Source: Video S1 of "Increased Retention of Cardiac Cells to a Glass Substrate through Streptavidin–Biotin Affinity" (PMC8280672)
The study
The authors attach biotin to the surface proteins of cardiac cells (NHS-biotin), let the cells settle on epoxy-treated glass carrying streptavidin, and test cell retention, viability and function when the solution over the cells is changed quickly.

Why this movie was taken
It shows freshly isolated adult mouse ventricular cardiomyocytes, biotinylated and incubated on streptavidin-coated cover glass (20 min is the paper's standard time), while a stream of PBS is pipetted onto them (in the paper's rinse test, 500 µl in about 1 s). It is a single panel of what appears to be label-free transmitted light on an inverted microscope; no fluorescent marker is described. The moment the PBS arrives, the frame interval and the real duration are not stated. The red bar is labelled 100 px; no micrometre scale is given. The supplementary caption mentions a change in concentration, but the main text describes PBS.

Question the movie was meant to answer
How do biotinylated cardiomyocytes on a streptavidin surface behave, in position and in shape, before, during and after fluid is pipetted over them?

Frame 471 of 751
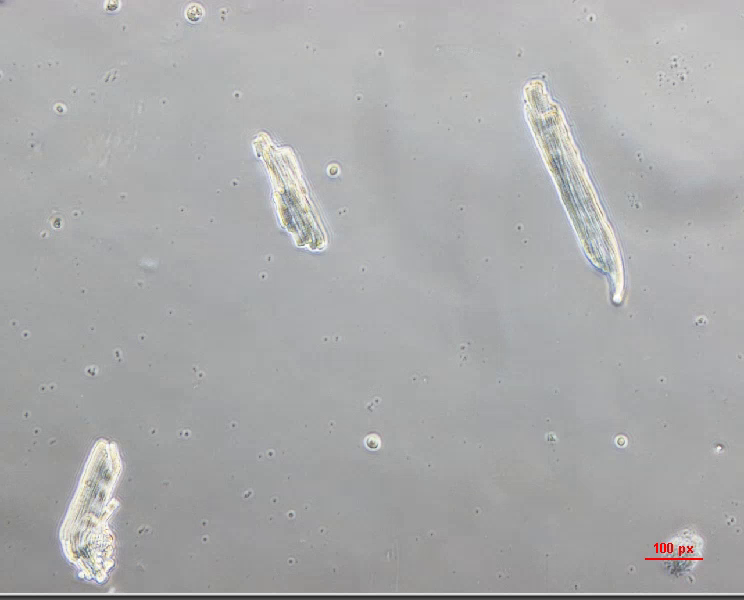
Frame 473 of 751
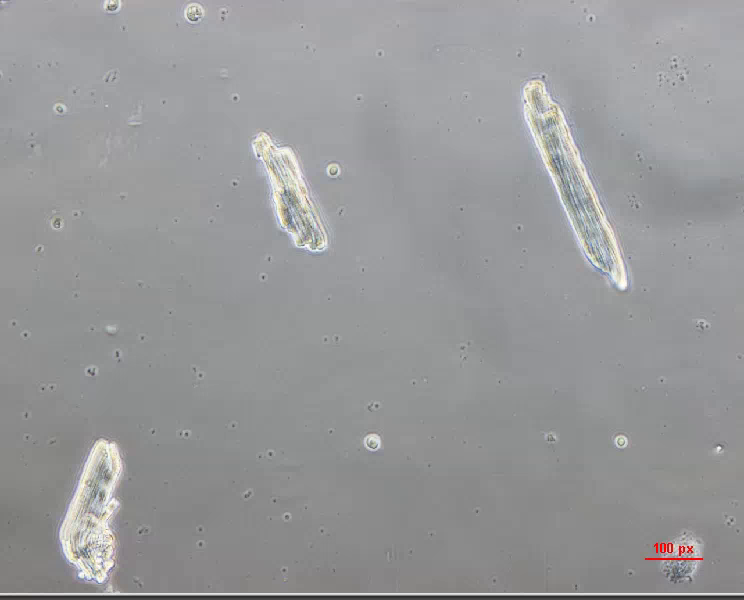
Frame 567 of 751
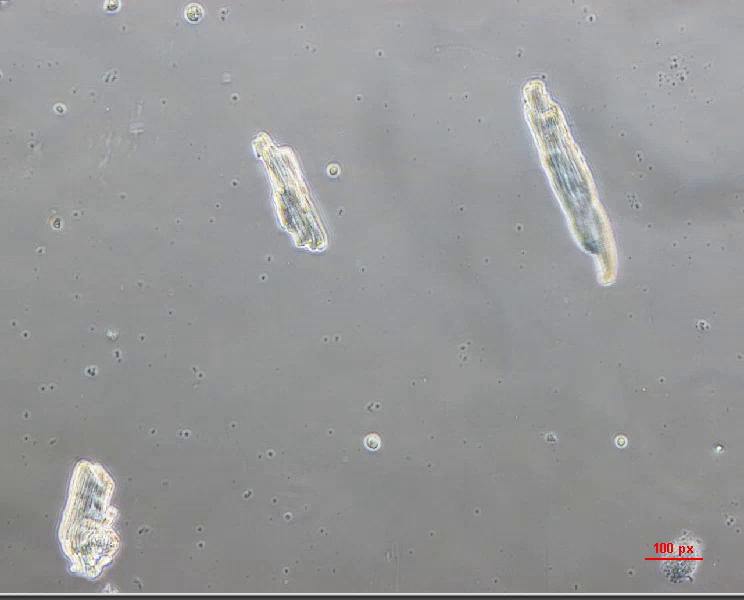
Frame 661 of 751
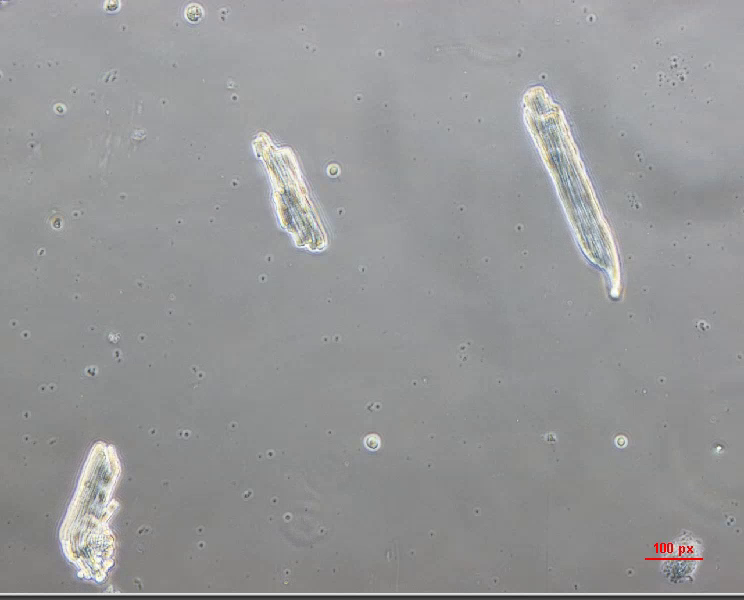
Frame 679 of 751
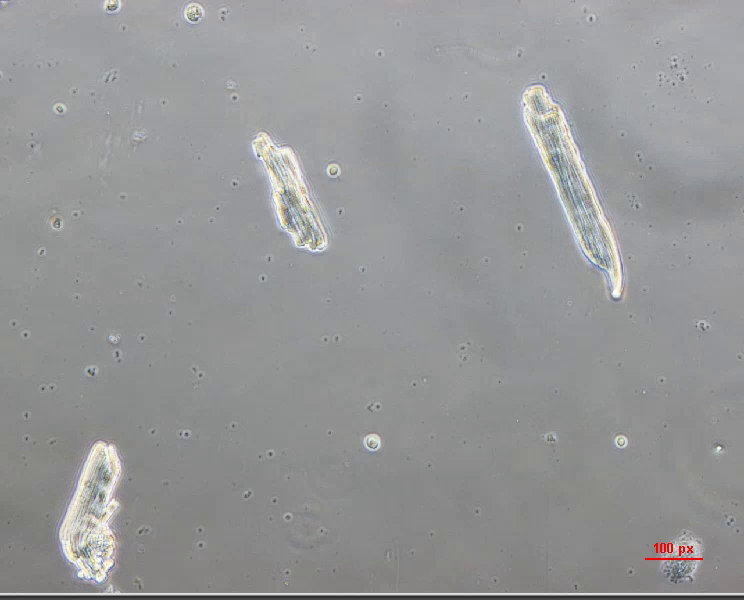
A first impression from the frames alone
One slow, one-way contraction crosses the cell and relaxes behind itself. Frames: the tail end is already shortened at 472. Swelling near the tail base (about 515) then moves toward the middle, and the stepped end becomes blunt about 601-622. By then the tail has already thinned and re-extended. Most small bodies hold still, so flow is unlikely to drive it. Knowledge: spontaneous calcium release waves can shorten isolated myocytes from one end. Inference: each disturbance lasts about 35-45 file frames. If that is roughly the paper's 1 s pipetting, playback is near video rate and the crossing takes several seconds. That would be slower than the roughly 100 µm/s commonly quoted for calcium waves. A slow wave would point to partly loaded stores, altered ionic conditions after the PBS, or a different process such as spreading metabolic failure that reverses. The background does not mention spontaneous contraction.

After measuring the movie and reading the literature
Contraction travels end to end in heart cell
After fluid is pipetted over them, one of three attached mouse heart cells shortens in a band that moves from one end to the other and largely relaxes behind itself; the paper already marks this as a "deformation wave", and its apparent slowness cannot be trusted because the clock is unknown.

An isolated heart muscle cell normally shortens all at once, because an action potential releases calcium everywhere together. An unpaced cell can instead pass calcium release along its length, so that a band of contraction travels through it. In this movie 1 of 3 attached myocytes shows such a band, once.

First, what cannot be tested here: there is no calcium dye, no drug, no unpipetted control and no frame rate, and the file jumps at 471-473 in brightness, tail position and a floating body. This is most likely a cut, so the start of the event and its delay after the PBS are missing. The "already shortened" tail at 472 is the middle of the event.

The observation itself holds. A band of widening of 7-10 px, against noise of 0.36 px, moves from tail base to stepped end between about 491 and 585, with onset linear in position (R2 = 0.988). An independent texture test gives the same order, 481 to 585, r = -0.986. Applied to the lower-left cell, that test finds every position changing at one update, 547, and in the middle cell no contraction. Debris stays within 0.1 px. Texture tracking shows segments shortening in sequence and, on the tail side, recovering while the far end is still short.

Some results go against a tidy story. Three tracked stretches misbehave, recovery is incomplete by 675-683, the picture updates only every 8-10 file frames, and the speed estimates differ by up to 45%.

The slowness claim is not supported. With the 50 um bar of Figure 4, the front covers about 0.8-1.2 um per file frame: 20-35 um/s if playback is real time, 32-56 um/s if the pulse lasted 1 s. Both clocks are assumptions, and 33 um/s at 23 C is a cited value for rat calcium waves (PMC8706945). Reversing metabolic failure or partly filled stores need not be invoked. That calcium drives this wave is inference, at about 0.80.

The source paper already shows it. Figure 6C displays this cell with arrows marking "the position of the deformation wave during cell contraction", and the text attributes contraction to PBS shear. The other figures and supplement pages opened do not show the event. What is left is measurement of a reported event.

Verdict: a real travelling contraction in one cell, correctly seen, already figured by the authors and of a known kind. An uncut recording with a stated frame rate and a calcium dye, over many cells, would decide whether the fluid pulse starts it at the loose tail.

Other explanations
1. Whole-cell action-potential twitch: about 0.02. Against: the onset test gives 481-585 in this cell and a single frame, 547, in the lower-left cell, so the method tells the two apart.
2. Flow drag, tilt or sliding: about 0.03. Against: sequential widening with shortening, neighbours and debris static within 0.1 px. For: the tail does change focus around 557-573.
3. Spreading metabolic failure or rigor that reverses: about 0.03. Against: regions shorten briefly and mostly recover. For: recovery is incomplete by 675-683.
4. Mechanically triggered calcium from a source other than ordinary store release (for example mitochondria): about 0.07. Hydrojet-evoked calcium propagates in failing myocytes and stays local in healthy ones (PMC4983655). The movie cannot separate it.
5. Unresolved or other: about 0.05.
6. An abnormally slow wave, from partly loaded stores or altered ions, as a sub-claim: not testable without a clock; the inferred range overlaps published values.

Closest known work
PMC8280672 (source; opened): same cell, same wave, drawn with arrows in Figure 6C. Left over: the kymograph, the comparison with the two other cells, and the discontinuity. These are measurements on a reported event, not a new finding.
PMC8706945 (opened): calcium-wave model that reviews measured speeds, 33-116 um/s in rat, including 33 um/s at 23 C. Same kind of process; calcium, not shape.
PMC7758443 (opened): cites spontaneous contractile waves in single myocytes (Capogrossi 1986) and mechanically triggered calcium waves; a model.
PMC4983655 (opened): hydrojet-evoked calcium release, propagating in failing and local in healthy myocytes; nanoscale stimulus with dye.
PMC5852542 (opened): calcium-wave speed in rat myocytes under acidosis; no flow.
PMC4488248 (opened): calcium waves in permeabilised mouse myocytes; no usable speed in the passages read.
Capogrossi 1986 (PMC2228851) and PMC2228853 are not in the open collection.

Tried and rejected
Sarcomere spacing by Fourier analysis along the axis: peaks at 4.5-6 px do not match a plausible sarcomere at about 0.71 um/px, so striations were not resolved. Update interval by autocorrelation of whole-frame change: no peak; replaced by update times in the cell region. A speck at (140,280) tested as a marker of the cut persists, so it was dropped. Drift, sliding and flow drag tested and not supported. A travelling front in the lower-left cell was looked for and not found. An earlier wave in the long cell between 141 and 471 was looked for: maximum change 2.97 grey levels against 5.89 during the wave, much of it slow background change since the quiet middle cell also shows 2.75. Original papers on shear-induced calcium release in myocytes were not found in ten searches (34 among them).

